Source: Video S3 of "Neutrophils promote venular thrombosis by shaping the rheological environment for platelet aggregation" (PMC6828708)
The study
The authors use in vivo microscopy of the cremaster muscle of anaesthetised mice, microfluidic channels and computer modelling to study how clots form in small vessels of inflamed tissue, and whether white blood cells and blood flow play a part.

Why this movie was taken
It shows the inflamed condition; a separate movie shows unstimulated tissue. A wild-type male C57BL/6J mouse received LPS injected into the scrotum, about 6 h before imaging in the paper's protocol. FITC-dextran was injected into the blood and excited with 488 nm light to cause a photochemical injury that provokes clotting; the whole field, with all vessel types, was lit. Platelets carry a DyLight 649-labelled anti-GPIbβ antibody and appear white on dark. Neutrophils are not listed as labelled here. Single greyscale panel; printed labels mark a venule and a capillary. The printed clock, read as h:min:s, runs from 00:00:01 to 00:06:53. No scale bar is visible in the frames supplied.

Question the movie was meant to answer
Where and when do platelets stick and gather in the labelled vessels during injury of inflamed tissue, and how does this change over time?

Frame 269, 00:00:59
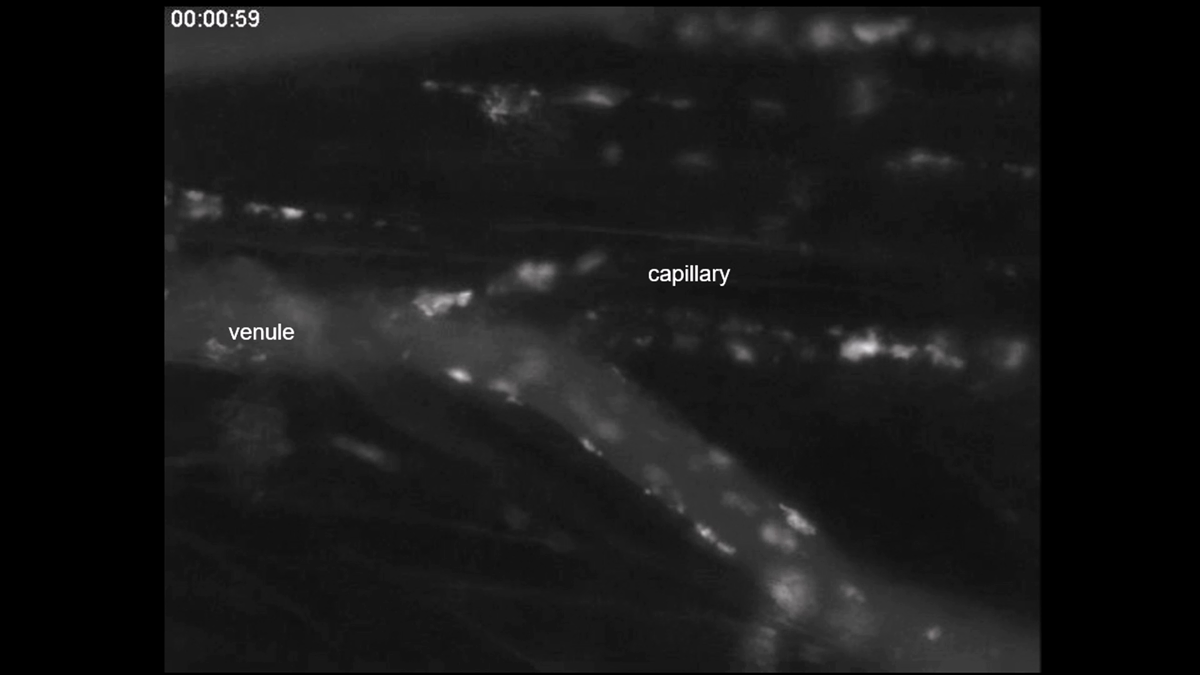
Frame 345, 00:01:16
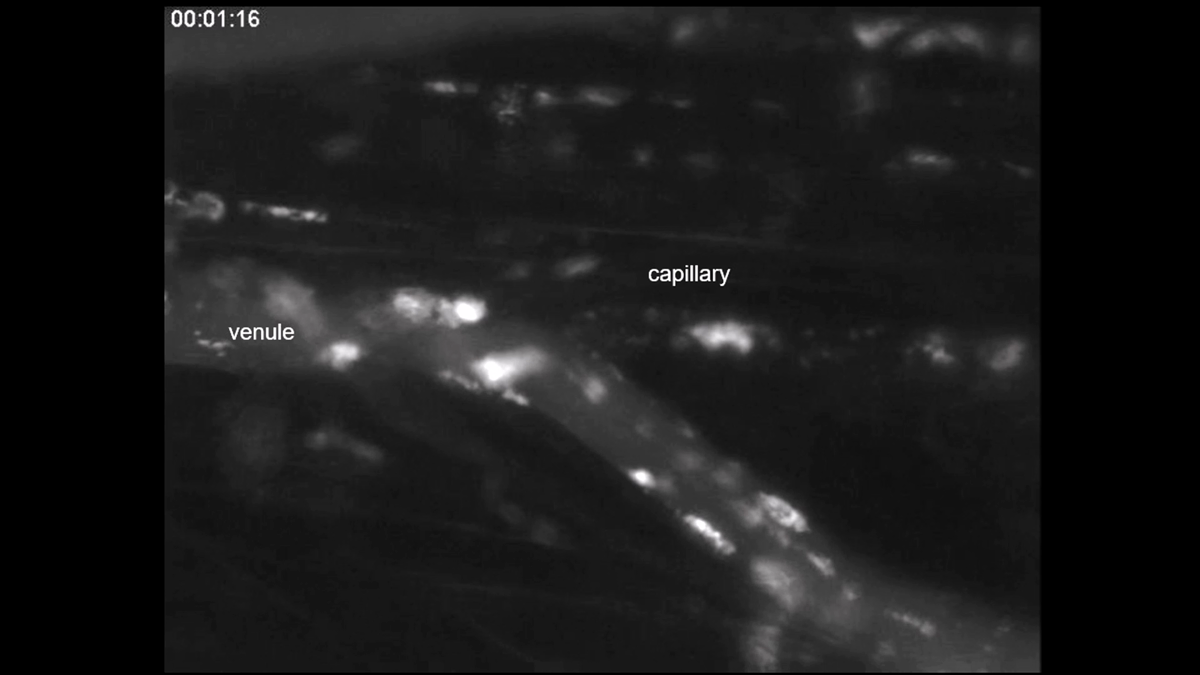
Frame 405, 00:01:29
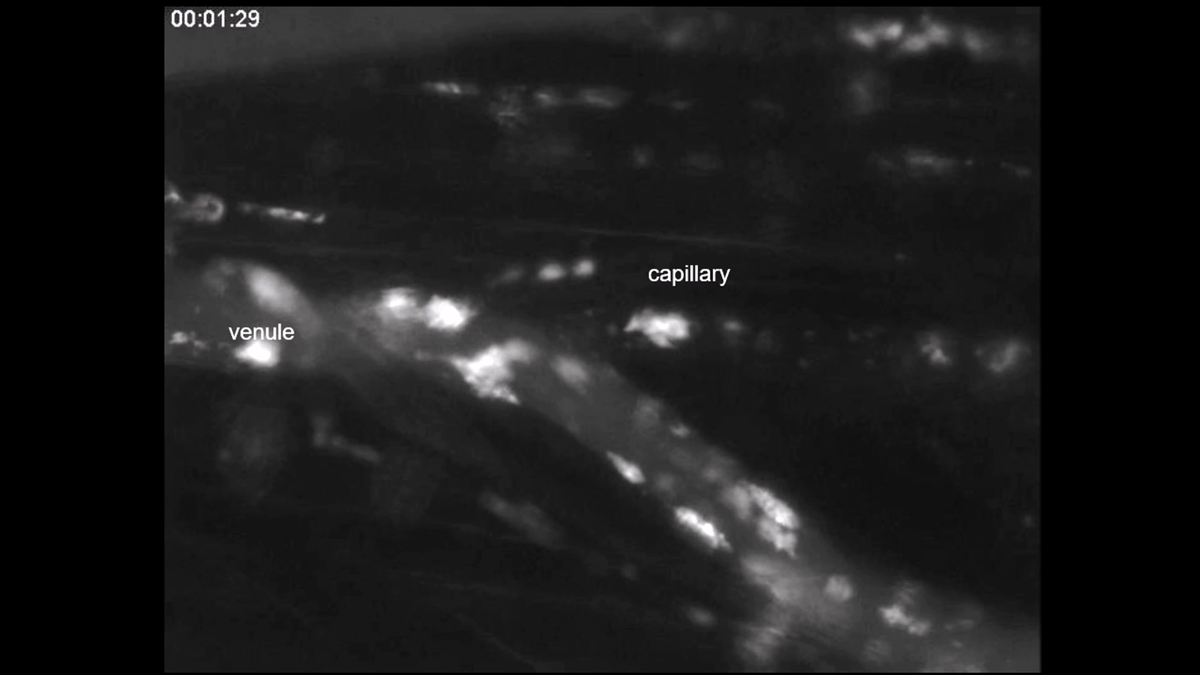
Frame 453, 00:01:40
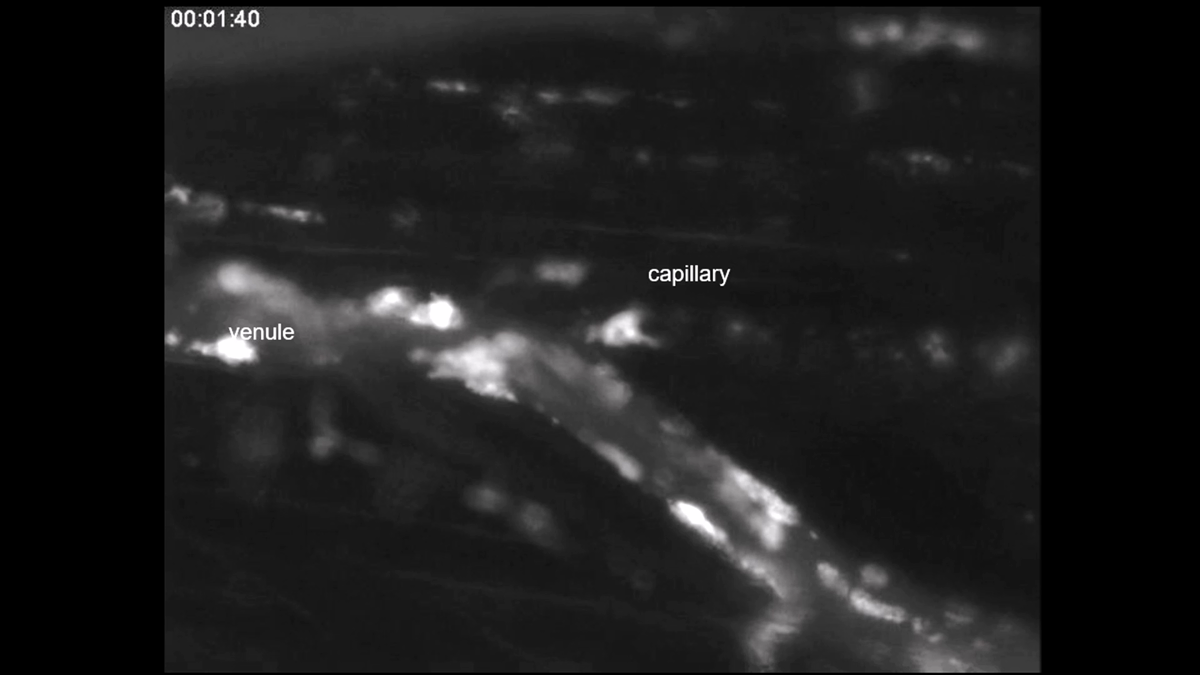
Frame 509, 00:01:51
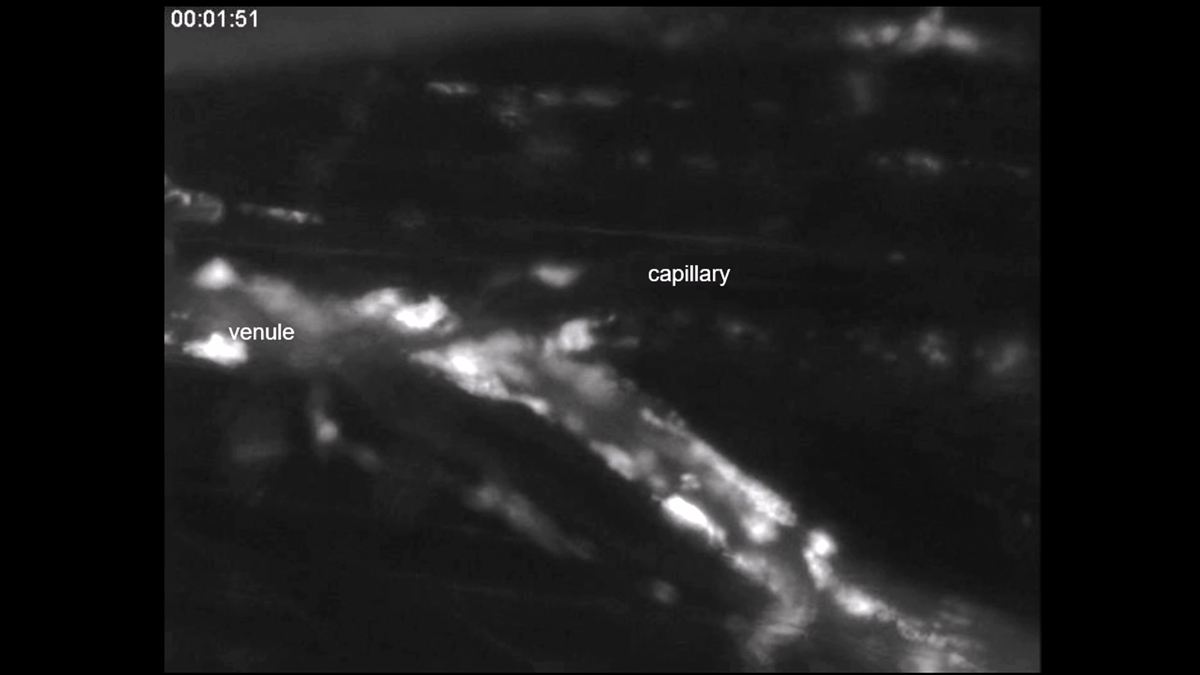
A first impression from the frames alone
Platelet accumulation peaks in vessels in roughly increasing size order, although all were lit from the start. Seen: the small parallel vessels and labelled capillary hold their brightest separate clumps at about 0:49-1:24, then fade. The fine vessel across the venule fills as a column at about 1:47-2:36. The venule saturates at about 3:24-4:23. The larger edge vessel shows its brightest clump only at about 6:33, with a new deposit growing beside it. Inference: time to peak may scale with vessel calibre, through platelet supply, shear washout of ADP and thrombin, or diversion of flow as smaller vessels close. A simple statement that inflammation moves thrombosis to the venule would miss such a sequence. Bleaching makes early deposits fade, so onset and growth rate are safer measures than late brightness. There are few vessels and one field.

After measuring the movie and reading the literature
Small vessels clot before venule; no size rule
In this one inflamed field all nine small-vessel regions reached half their platelet brightness before the single venule did, but width did not rank the small vessels among themselves and the order was not repeated in a second inflamed field, so no rule of vessel size is shown and the cause is untested.

When a whole inflamed field is lit, do vessels clot in order of size? Two limits come first. Blood flow, true lumen width and bleaching cannot be measured from these files, and there is only one inflamed field with neutrophils intact that shows several vessels. The mechanism is therefore untested.

The sequence itself is real. All nine small-vessel regions reached half their platelet brightness before all three regions of the single venule: 41-53 s in seven, 90 and 111 s in two fine vessels, 130-139 s in the venule. Correcting for a plausible range of fading keeps that order.

It does not amount to a rule of calibre. Among the nine small regions width did not predict peak time (rho 0.13, p=0.73), and the stronger trend over twelve regions counts one venule three times. The large edge vessel's late peak is a clump passing through a blurred vessel cut by the frame.

First adhesion gives a mixed answer. Stationary platelets are sustained on the main venule segment by 8 s, earlier than in five of six small regions. But that segment is the largest area measured. Per area, three small regions hold about two to four times as many spots at 20 s, and by 10% of final signal the venule is later. So the venule starts early, yet slower adhesion per wall area is not excluded.

Small vessels dim in two ways. Some clumps stay put and fade; bleaching is likely but inferred. One tracked clump slid about 320 pixels in 56 s from the right-hand vessel to the venule wall, growing brighter as it went. Other departures were not counted. A focus change at about 110-122 s makes the fine vessels' exact peak times unsafe.

The other movies do not repeat it cleanly. In unstimulated tissue two capillaries lead, but another is as late as the venule, and one dim venule part is early; peaks run to the end of the record. In the neutrophil-depleted inflamed field two narrow vessels and the wide trunk are all early, and other narrow vessels take up to 511 s.

The paper prints this very field in Fig. 1G, with bright small vessels at 30-60 s and a filled venule by 180 s. Its text keeps capillary-first growth for unstimulated tissue and direct venular adhesion for inflamed tissue. What is left is small: one clump suggesting that both routes can occur in inflamed tissue. The best account, at about even odds, is that a wider vessel simply takes longer to fill, with transport and fading shaping the decline.

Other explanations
1. Calibre as a general rule (supply, washout, flow diversion). For: small-versus-venule contrast here; positive S2 trend. Against: no significant relation within small vessels; S6 rho -0.19. Flow not measurable. About 0.15.
2. Network position: clots form upstream and slide or grow downstream. For: 1 tracked clump; S2 thrombi extending from capillaries along the side vein. Against: VenM summed about 1.4 million grey units at 105 s, against about 0.2 million for the saturated clump, so most venule signal is not that clump. About 0.2 as main cause.
3. Vessel type: the edge vessel as a late-clotting arteriole. For: late deposits and Fig. S1 onset means of about 180-330 s. Against: a clump streaks from the top-right vessel towards it near frame 317, which suggests a vein. Bears only on the edge vessel; undecided.
4. Fading, saturation and focus as the whole cause. For: all present; the focus change coincides with fine-vessel peaks. Against: half-time order survives the fading correction and most small vessels rise before the focus change. About 0.1 for the whole order; more likely for the fine vessels' exact peak times.

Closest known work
PMC6828708 (source, opened) is the nearest: the same field in Fig. 1G, capillary-to-venule growth in unstimulated tissue, arterioles slower than venules. Left as new: only that in this inflamed field one clump from a small feeding vessel slid into and lodged at the venule, and that width did not rank the small vessels.
PMC3401143 (opened, passages): FITC-dextran light injury in mouse cremaster venules averaging 45 um, onset and cessation times, faster with LPS; about 100 um of a venule is lit and no comparison across sizes was seen.
PMC4495092 (opened, passages): ferric chloride occlusion times in cremaster venules, with diameter and shear measured; different injury, no capillary comparison seen.
PMC10581236 (abstract opening only): targeted capillary photothrombosis; single vessels.
No paper plotting clotting time against calibre in one lit network was found in the searches; coverage is limited to open papers' titles and abstracts.

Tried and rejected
Pure fading as cause of the order: rejected on corrected half-times, though the fading rate was assumed from clumps. A general size law: not supported within small vessels or in S6; with 9 small ROIs of only 24-32 px, a weak relation could be missed. Edge vessel as the largest, last point: rejected. First memory load failed and was redone with one channel. Limits: widths come from maximum projections broadened by blur; ROIs are hand-drawn; display scaling unknown; C6 and topR traces fall below baseline after clumps leave, so their late values are not used; the spot counter misses merged or blurred clumps, is not area-normalised in its threshold, and C6's 1 s onset means platelets were already there at the start; the clump's late signal may include venule-wall signal; S6 begins at 25 s with signal present.

